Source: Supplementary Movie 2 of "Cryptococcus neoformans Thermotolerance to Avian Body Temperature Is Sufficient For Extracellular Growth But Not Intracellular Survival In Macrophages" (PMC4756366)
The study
The authors grow primary macrophages derived from chicken blood monocytes, let them take up the pathogenic yeast Cryptococcus neoformans, and film or count what becomes of yeast and host cells at bird body temperature (42 °C) and at lower temperatures.

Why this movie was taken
It is an example from the time-lapse experiments at 42 °C, following yeast already taken up by macrophages. The yeast is strain H99GFP, which expresses GFP (green); its normal cell diameter is 3–5 µm. Yeast were added at 10 per macrophage for 2 h, then free yeast were washed off. Single panel, 20× objective. The first 10 frames are one still, phase contrast merged with GFP, to show where the yeast is; after that the movie is phase contrast (grey) without the green overlay. Frames are 2 min apart, so the roughly 167 distinct frames cover about 5.5 h. No clock or scale bar is described.

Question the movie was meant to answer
What happens over several hours to a yeast cell inside a chicken macrophage at 42 °C, and to the macrophage holding it?

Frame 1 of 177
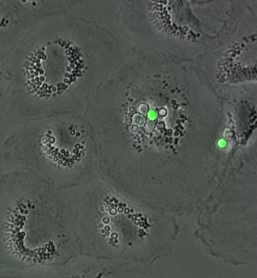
These are primary chicken macrophages, spread so thin that phase contrast shows mainly the nuclear region, ringed by refractile granules and vesicles that are probably a mix of lysosomes, lipid droplets and vacuoles. A macrophage normally seals an engulfed yeast in a phagosome, then acidifies it and fuses it with lysosomes to kill and digest the contents. In mammalian macrophages *Cryptococcus* often resists this: it can bud inside the phagosome, lyse the host or be expelled with the host left alive. Here the temperature, 42 °C, is normal for the bird but near or above the yeast's growth limit, so the film tests whether the yeast grows, persists, escapes or is destroyed.

At the start, the central macrophage holds one strongly GFP-positive yeast near its nucleus, among several swollen vacuoles. The yeast is round with no obvious bud, and its GFP suggests an intact cell, though fluorescence alone does not prove viability. A neighbouring vacuole holds mottled material with weak GFP, perhaps a damaged or partly digested yeast. A second bright yeast lies beside the adjacent macrophage's granules; whether it is inside is unclear from a still. The hosts remain flat, with no rounding or blebbing to suggest death.

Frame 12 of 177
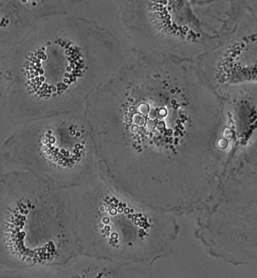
The infected macrophages are shown at the same moment as in the GFP still, now without the fluorescence, so neither survival nor change can be judged yet. The missing GFP says nothing about yeast death.

Phase contrast now shows the yeast bodies themselves. In the central macrophage, the GFP-marked yeast is a dull, poorly outlined grey body wedged among brighter round compartments, while the yeast beside the neighbouring macrophage is a smooth, refractile sphere with a sharp rim. Neither has a visible bud. The difference could reflect focal depth or the crowded surroundings near the nucleus, or a real difference in the yeasts' condition; one time point cannot decide.

The bright spheres around the central yeast, including the small, very bright one directly beside it, lacked strong GFP. They are probably vacuoles, as I called them earlier, although yeast that have lost their GFP remain possible. The mottled, weakly GFP-positive body fills a round compartment about as wide as the marked yeast.

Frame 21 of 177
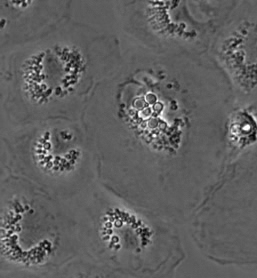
The macrophage on the central cell's flank draws itself together and brings its yeast inward. The refractile sphere starts at its margin, lies against the cell's lower edge midway through, and ends as a bright body within the compacted, granule-filled cell body. Actin–myosin contraction probably drives this, with late uptake or inward transport of an already enclosed yeast. The cell could also have simply moved over it, so phase contrast cannot prove engulfment. The rounding and brighter halo mean this host is thicker, but there is no lysis or blebbing, so I read it as motility for now.

In the central macrophage, the large bodies reshuffle near the nucleus. The GFP-marked yeast moves to the outer side of the group, where its rim becomes sharp and no bud shows. The weakly GFP-positive mottled body loses its round outline within about 10–12 min and becomes a small, irregular bright pocket around a dark core. It could be a damaged yeast breaking down or a compartment losing fluid, though squeezing by its neighbours and a focus shift contribute. Pale folds or vacuoles appear along one side, perhaps ruffles or macropinosomes.

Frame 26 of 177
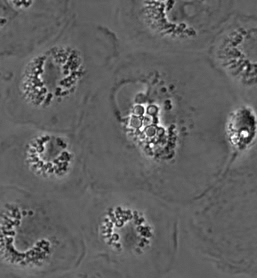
The flanking macrophage stays compact while its contents churn. Its refractile yeast travels from one side of the granule mass to the other and back toward the lower part, often moving about its own diameter or more in 2 min, always within the cell outline. That favours a yeast carried inside the host, probably in a phagosome moved by cytoplasmic flow or microtubule motors, although a yeast stuck to the surface remains possible. The broad process behind this cell narrows to a strand, consistent with a retracting tail and continued motility rather than lysis.

In the central macrophage, the large bodies shift together away from a clear, rounded, dark-edged space, which enlarges as the pale fold beside it shrinks. This may be a swelling vacuole or macropinosome, or a ruffle folding over. A dull grey body comes into view beside it at nearly full size, so it was probably uncovered or brought into focus rather than budded. I see no clear yeast growth, digestion or escape.

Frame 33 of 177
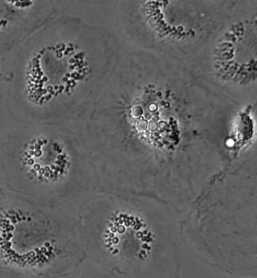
The flanking macrophage's yeast goes from within the granule mass to the cell's edge. It lies inside the cell body for the first few minutes, then within about 4 min appears as a bright sphere projecting from the lower margin, where it stays. This could be the start of non-lytic expulsion (vomocytosis), in which the phagosome fuses with the plasma membrane. However, the yeast is still touching its host, may be covered by thin cytoplasm, and reached this margin before. The host elongates without bursting, so lysis is unlikely.

In the central macrophage, the large clear space collapses within about 4 min, fitting a macropinosome that emptied or a ruffle that folded flat. Fine radial striations then surround the granules, perhaps membrane folds or cytoskeletal bundles under tension. The dull grey body beside the space disappears next to the GFP-marked yeast, which looks slightly larger for a few minutes, suggesting overlap or fusion of a vacuole with the yeast's phagosome. The small sphere beside the yeast, which lacked GFP at the start, brightens over successive frames, perhaps rising or changing content; focus also shifts, so this does not identify it as yeast.

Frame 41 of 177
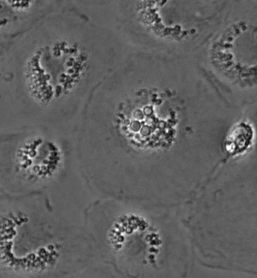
The flanking macrophage has not expelled its yeast. The bright sphere that projected from its lower margin is back within the cell outline about 6 min later, bulges at the edge once more, then ends inside, near the base of the tail. This weakens my suggestion of early vomocytosis: the yeast is probably still in a phagosome, pushed about by a contracting, motile host, although a yeast stuck to the upper surface could look similar. The host shortens into a compact oval on a thin, taut tail, with its internal compartments clearer and no sign of lysis.

The central macrophage relaxes and flattens. Its radial striations fade within about 6 min, a broad, rounded margin becomes visible around it, and its granules settle more evenly, fitting renewed spreading by actin-driven protrusion. The round body that had brightened turns grey like its neighbours as the cell flattens, so it probably dropped back toward the focal plane rather than changing its contents. The large bodies pack together, but I see no clear budding or digestion.

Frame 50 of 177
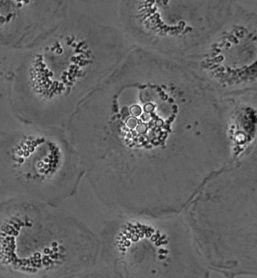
The central macrophage opens a large clear compartment beside its big round bodies again. A pale crescent by the midpoint swells over the next 4–8 min, pressing the surrounding granules into a single row. Because it persists and displaces organelles, a fluid-filled vacuole or macropinosome now seems likelier than a folded ruffle, though only its outline is visible. A dull grey body reappears at its edge, weakening my earlier suggestion that it had fused with its neighbour; it was probably hidden. The big bodies keep their number and size, so there is still no clear budding or digestion.

The flanking macrophage briefly shows two refractile spheres bulging from the margin facing the central cell, then one, which returns within its outline. The second could be another yeast, a vacuole or a bleb; its sudden appearance at nearly full size argues against budding. The host then flattens and spreads again, losing its bright halo, which supports contraction and motility rather than death. Nothing has been expelled.

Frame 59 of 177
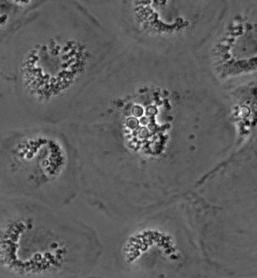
The central macrophage loses its clear compartment for a second time. It narrows to a crescent over about 12 min, then is no longer visible within the last 4 min, and the granules strung along its edge scatter. Slow shrinkage with a quick finish fits a macropinosome or vacuole losing fluid and then fusing with another membrane, though flattening of the cell could also close it. The granule arc on the opposite side of the nuclear region also breaks up, so the whole perinuclear area is probably being remodelled. The large round bodies keep their number and approximate size, again giving no clear sign of budding or digestion.

The flanking macrophage carries its yeast from the lower edge across to the opposite side of the granules within about 4 min, then away from the tail. The yeast stays round and sharp-rimmed among host granules, which supports internal transport over expulsion. The macrophage beyond it pulls its granules into radial streaks as its margin ruffles and shifts, so the motility is not limited to cells holding obvious yeast.

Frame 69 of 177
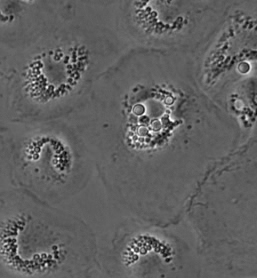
The flanking macrophage loses its yeast and survives, which fits non-lytic expulsion (vomocytosis). The yeast is still among the granules about 4 min in, then within roughly 2 min lies clear of them as a bright, haloed sphere. If it was enclosed, as its movement among the granules suggested, the phagosome probably fused with the plasma membrane, though release of a surface-stuck yeast remains possible. The host keeps its granules and shape, with no sign of lysis.

*Cryptococcus* cannot swim, so its next move, about three diameters in 2 min, must be drift or traction by host membranes. It reaches the neighbouring macrophage's granules, then shifts along them; contact is clear, uptake is not.

In the central macrophage, a new clear vacuole opens among the large bodies and swells over about 10 min, pushing them apart, probably through vesicle fusion and fluid entry. The GFP-marked yeast lies against it as a smooth, dark-rimmed sphere, much like the yeast just expelled next door, and shows no bud. The other large bodies show no clear budding or further breakdown.

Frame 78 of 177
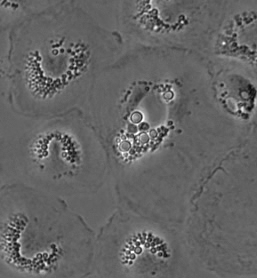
The central macrophage keeps inflating its clear vacuole, whose outline about doubles in area over about 18 min and becomes roughly as large as its first one. The growth is steady, and granules bridging one side part into two groups, as expected of a pressurised, membrane-bound compartment rather than a ruffle. Macropinosome or endosome fusion, with water following solutes, is probably feeding it. It contains no visible yeast, so I cannot call it a swollen phagosome. The GFP-marked yeast stays pressed against one side as a smooth, dark-rimmed sphere of constant size, with no bud. The small sphere that lacked GFP is carried to the opposite side with the separated granules. The once mottled body is now a small, dark, granular remnant beside the yeast.

The expelled yeast leaves the field within about 4 min, and no yeast-sized sphere remains in the visible part of the neighbouring macrophage. That supports a loosely attached, extracellular yeast, though uptake beyond the edge is possible. The former host moves further into view with an intact outline and granules, strengthening the case for non-lytic release. Its pale compartment stretches into an oval, so it is probably a soft vacuole rather than a walled yeast.

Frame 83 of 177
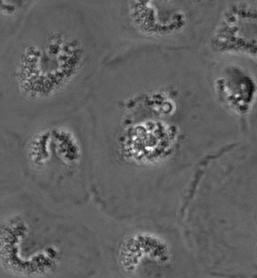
The central macrophage empties its large vacuole abruptly: the compartment is still nearly full-sized about 4 min in, and 2 min later it is gone. Its second collapse ended quickly too, but only after a slow shrinkage that is missing here, so sudden fusion with the plasma membrane, releasing the fluid, is the likeliest cause; rupture inside the cell or rapid flattening is possible. The dark strip squeezed beside it, probably the nucleus, widens into the freed space, supporting relief of real pressure.

The large bodies and granules then pack into a round cluster, probably drawn together by cytoskeletal tension. The GFP-marked yeast, until now the sharp-rimmed sphere against the vacuole, is carried into this cluster whole and then blurs in the last frame as focus drifts across every cell. The coarser look is therefore not digestion, and nothing yeast-like appears outside the host. The other haloed sphere, which stays apart with the separated granules, is the one that lacked GFP at the start.

The former host compacts and trails a thin tail again, so it still contracts after losing its yeast.

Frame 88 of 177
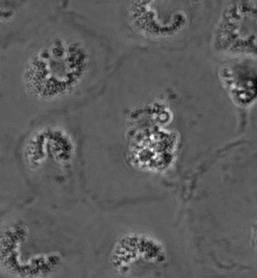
The central macrophage keeps drawing its organelles together in the 10 min after its large vacuole emptied. Granules that lay loosely around the nuclear region are gathered in, the cluster narrows, and a smooth bright rim forms along one side over the last few minutes. The cell is therefore becoming thicker there, probably under actin–myosin tension. It shows no lysis, so I read this as contraction.

The sharp-rimmed, haloed sphere with the separate granule group moves with that group toward the main cluster. It is the small sphere that lay beside the GFP-marked yeast at the start and lacked GFP, so it is probably a vacuole and not the marked yeast. It keeps its size and shows no bud. The marked yeast is inside the blurred main cluster, where at best a faint pale disc can be made out, so its condition cannot be read for now. Nothing of its size leaves the host.

The macrophage diagonally adjacent shifts toward the central cell as its open granule horseshoe closes around the nucleus and ruffled margins appear ahead of it, fitting active spreading. The former host drifts toward the field edge, its tail still attached.

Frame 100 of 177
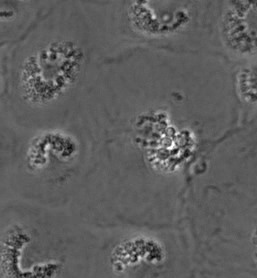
The central macrophage eases out of its contraction and shifts its granule-rich centre toward the former host's side, probably by protruding that way while internal tension relaxes. The smooth bright rim shrinks, fine straight striations fan out ahead for a few minutes, probably membrane folds or actin bundles, and the grey nuclear region reopens behind the large bodies. In the last 8 min or so a curled ring forms at the leading margin, probably a ruffle folding over and perhaps closing into a macropinosome; fluid uptake is not shown.

The haloed, GFP-negative sphere dulls to grey within about 8 min without changing size, so its refractility probably reflected height or focus. Several round bodies become distinct again and keep their number and size for about 16 min, with no visible budding or breakdown. The pale one at the middle of the cluster lies where the GFP-marked yeast was last seen relative to its neighbours, so it is the best candidate, but the preceding blur leaves this uncertain.

In the macrophage above, a pale sphere appears over the nuclear region and persists, either a vacuole or a yeast. The former host, still intact, settles at the edge of the field with part of its granules in view.

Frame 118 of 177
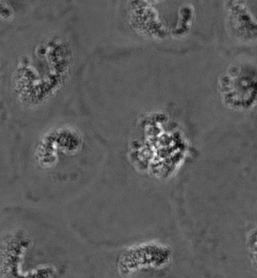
The central macrophage stops leaning toward the former host's side and contracts again. Its curled ring softens to a pale patch within about 12 min and then disappears without yielding a distinct vacuole, so a ruffle that folded back now seems likelier than a macropinosome. Over the last 12 min, a bright rim thickens along that margin and the organelles tighten into a rounded cluster, probably under actin–myosin tension. Dark granules from the thin outer cytoplasm creep inward to the cluster, fitting microtubule-motor transport or inward cytoplasmic flow.

Midway, about five smooth, round bodies stand out sharply. The pale, bright-edged one that probably holds the GFP-marked yeast is whole and has no bud. Two smaller ones touch like a mother and bud, but they came together from opposite sides of the nuclear region, so they are separate bodies, and neither grows. The later blur accompanies thickening and focus change, so digestion is not shown.

In the macrophage above, the pale sphere moves from over the nucleus into the granule arc within about 6 min and stays there as a bright spot for a while, so the cell probably drew in a vacuole or other cargo. The former host moves back into view from the field edge, intact and carrying rounded bodies near its nucleus.

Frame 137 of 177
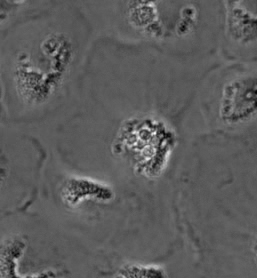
The central macrophage has kept its large round bodies intact. As they come back into clear view after about 25 min, four separate, smooth-rimmed bodies sit together with smaller compartments between them. The lowest, a pale body with a bright edge, follows on from the likely GFP-marked yeast of the last note. It keeps its size and has no bud, though phase contrast cannot prove which body is yeast. All four turn duller or blur in the last 6 min, with a change in focus or cell thickness, so this is not evidence of digestion.

The organelle cluster also shifts gradually by about one large-body diameter, away from the bright, straight rim. That rim probably marks a contracting rear edge under actin–myosin tension.

The smaller neighbouring macrophage, with no obvious yeast, crawls several large-body diameters past the central cell. Its granules and nuclear region follow a broad, thin margin already spread ahead, then the granule horseshoe flattens into a band with a bright trailing side. This fits protrusion followed by rear contraction, showing that macrophages remain motile at 42 °C.

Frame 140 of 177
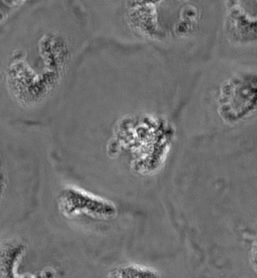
The central macrophage's round compartments lose their separate outlines over 6 min. The paler bodies go first: the lowest is faint within 2 min, and a finely granular patch lies there by the end, while one darker body keeps a bright-edged rim. Vacuoles may have fused or shrunk, or host granules may have slid over them. Digestion of a yeast is also possible, but every cell looks more haloed, so focus has shifted and I would not claim it. There is no clear budding, expulsion or host lysis.

A small rounded lobe at this cell's edge moves slightly outward and gains a narrow neck. It was already present, so it is probably a displaced organelle group or vacuole, though a yeast is possible.

The smaller macrophage straightens its granule band and moves away from the central cell, mostly in the first 2–4 min. Its bright, straight side trails and a thin margin spreads ahead, supporting rear contraction behind actin-driven protrusion.

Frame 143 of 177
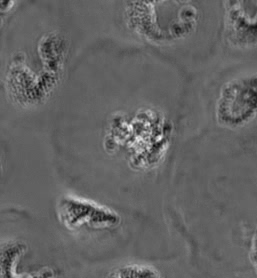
The central macrophage appears to be releasing the tension that had bunched its organelles. Its bright, straight rim shortens and breaks up over 6 min, the straight fold running from the cluster toward its neighbour fades within about 4 min, and a rounded thin margin shows around the cell. The cluster loosens into two lobes with a deepening notch between them, as expected if actin–myosin pulling eases and the cell flattens.

One dark, ringed body stays in the upper part of the cluster, so the compartments have not all gone; it could be a yeast or a vacuole. The small side lobe rounds up but stays attached at much the same size, giving no sign of budding or release. There is no host lysis.

In the macrophage above, granules extend around the nucleus until they join its two round bodies, probably by transport along microtubules. The smaller macrophage keeps creeping away from the central cell, its bright edge still trailing as its granules fan into a wedge.

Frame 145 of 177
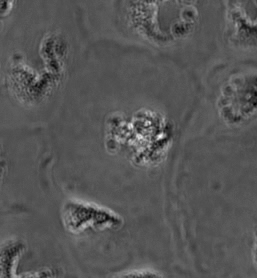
The central macrophage stays in its relaxed, spread state, and its organelles barely move over these 4 min. The two lobes and the notch between them persist, so the loosening has slowed. The small side lobe darkens but keeps its size and attachment, more consistent with a focus or content change than with budding. A faint round outline appears just beyond the lower granules by the end; it is probably a small vacuole in the thin cytoplasm, but too faint to call a released yeast. The condition of the GFP-marked yeast remains unreadable.

The former host changes more in appearance. Its granule band resolves into several separate round compartments along the edge, while folds show in the thin margin ahead. It showed similar separate compartments about 45–55 min ago, when it was also out of sharp focus, so focus or flattening has probably revealed existing bodies rather than new swelling.

The smaller macrophage has nearly stalled, holding its wedge of granules behind the same bright edge. No host lyses.

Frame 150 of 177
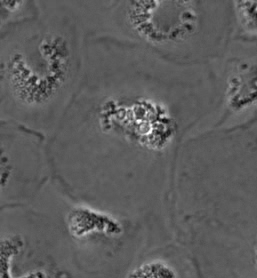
The central macrophage still holds its round compartments, so my suggestion that some had fused or been digested about 20 min ago now looks weaker. As focus improves over these 10 min, several round outlines return among the granules. One pale, bright-walled sphere becomes clear in the last 4 min, just below a darker body, the same arrangement as before the blur. It is therefore probably the pale lowest body seen then, the likeliest carrier of the GFP-marked yeast, uncovered whole rather than newly formed. It shows no bud.

The organelle cluster moves a little over one large-body diameter away from the smaller macrophage, and its notch fills into a wedge, probably through cytoskeletal traction as the cell shifts. The side lobe's outline is lost in a row of granules, favouring organelles over a yeast.

In the macrophage above, the lower round body breaks up into the granule arc within about 6 min, so it was probably a granule cluster or vacuole; the upper one persists. The upper-left macrophage's granules open into a horseshoe around its nucleus, fitting relaxation or flattening. No host lyses.

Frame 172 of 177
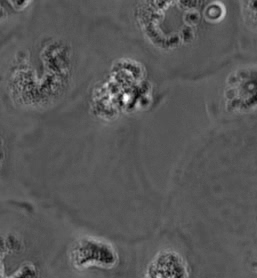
The central macrophage expels a yeast and survives, which is strong evidence for non-lytic expulsion (vomocytosis). The bright-walled sphere of the last note is now almost certainly a yeast, and probably the GFP-marked one. It sits among the large bodies for about 20 min while a bright, straight rim forms along one side of the host, then slides to the end of that rim and lies at the margin for a few minutes. About 30 min into this stretch it comes free within a single 2-min step, as a sharp, haloed sphere of similar size two diameters away, while the other large bodies stay behind. It emerges on the side the organelle cluster is moving away from, as tail-like strands trail there. In mammalian macrophages such release is by fusion of the phagosome with the plasma membrane (PMC2920849); here the fusion itself is not visible.

The host keeps its granules and shows no lysis; its later blur is largely loss of focus. The freed yeast stays beside its host for about 4–6 min, then drifts several diameters over about 10 min to the macrophage above, with no uptake shown. It has no bud and looks intact, so digestion is unlikely, though viability is untested.

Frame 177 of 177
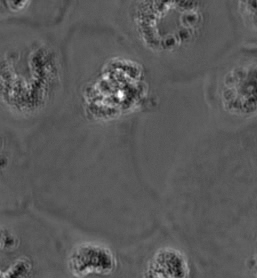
The expelled yeast is free and its former host is still alive, which strengthens the case for vomocytosis. Lying beside the upper macrophage at the start, the yeast is gone 2 min later and does not return. That macrophage gains no matching sphere; its dark-centred round body was already there. Capture so fast is unlikely, so the yeast probably drifted out of view or focus, only loosely attached if at all.

About 20 min or more after expulsion, the central macrophage keeps its granules, large compartments and thin margin, with no blebbing or lysis. The dark fold on its flank fades within about 6 min and the lobed organelle cluster becomes broader and rounder, probably as actin–myosin tension eases. A few granules jut from that flank in the last frame, perhaps beginning to spread. The neighbouring macrophage's granule horseshoe moves steadily away, so motility continues.

The film therefore ends with release rather than visible budding, digestion or host death, though neither the yeast's viability nor membrane fusion was tested.

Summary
Chicken macrophages hold engulfed yeast in phagosomes, which they normally acidify to kill the contents, while actin–myosin contraction and membrane traffic keep moving organelles and cargo. At the start, one macrophage held a strongly GFP-positive yeast near its nucleus, and a flanking cell held or touched a second. Over the first 1.6 h of live filming, the flanking macrophage contracted and respread, and its yeast moved repeatedly between granules and margin. At about 1.7 h that yeast came free within 2 min; its host stayed intact and crawled on. Between about 10 min and 2.3 h, the central macrophage opened and lost a large clear vacuole three times, then contracted and relaxed repeatedly. The GFP-marked yeast stayed among its large round bodies as a smooth sphere without a bud. A weakly GFP-positive, mottled body beside it lost its round shape early and became a small, dark remnant. At about 5.1 h, a yeast, probably the marked one, moved to a bright, contracted margin and emerged within 2 min as a haloed sphere. The host kept its granules and thin margin for the remaining 24 min. I saw no clear budding or host lysis, and no digestion of the marked yeast.

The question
Largely answered. Over about 5 h at 42 °C, the yeast in the central macrophage most probably stayed whole without visible budding, was then expelled, and left its host alive: non-lytic expulsion (vomocytosis). Frame 1 shows the GFP-marked yeast inside. The same body can be followed to frame 82, and a matching body from frame 91 to frame 165, when it lies outside; frame 177 shows the surviving host. Two blurred stretches, of about 15–20 min each, weaken the chain, so its identity at release is probable, not certain. The flanking cell's release, between frames 61 and 62, supports this, but that yeast may only have been surface-attached. Membrane fusion and yeast viability were not shown. In mammalian macrophages, release occurs by phagosome–plasma membrane fusion (PMC2920849) and heat-killed yeast do not drive it (PMC6935858), which would favour a live yeast here.

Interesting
First, the central macrophage filled and emptied a clear vacuole three times, the last emptying within about 2 min. This could be macropinocytosis with fluid release, or a response to infection. I am confident of the cycles, not the cause. Fluorescent dextran, macropinocytosis inhibitors and uninfected controls would test it.

Second, a bright, straight rim formed at the margin before the central cell's expulsion, on the side its organelles were leaving, and the flanking host also contracted repeatedly before release. Contraction might bring phagosomes to the membrane. Confidence is low, because similar rims formed without expulsion, and in mammalian macrophages actin cages around the phagosome hold yeast in (PMC2920849). Live actin and membrane reporters, with myosin inhibition, would test it.

Third, the central macrophage released one whole yeast, but the weakly GFP-positive body collapsed within about 10–12 min and was not seen to leave. Hosts might expel intact yeast and retain damaged ones. This is a guess from one cell, and the mottled body may not have been a yeast. Continuous GFP, a cell-wall stain, a pH reporter, and viability staining of expelled yeast would test it.

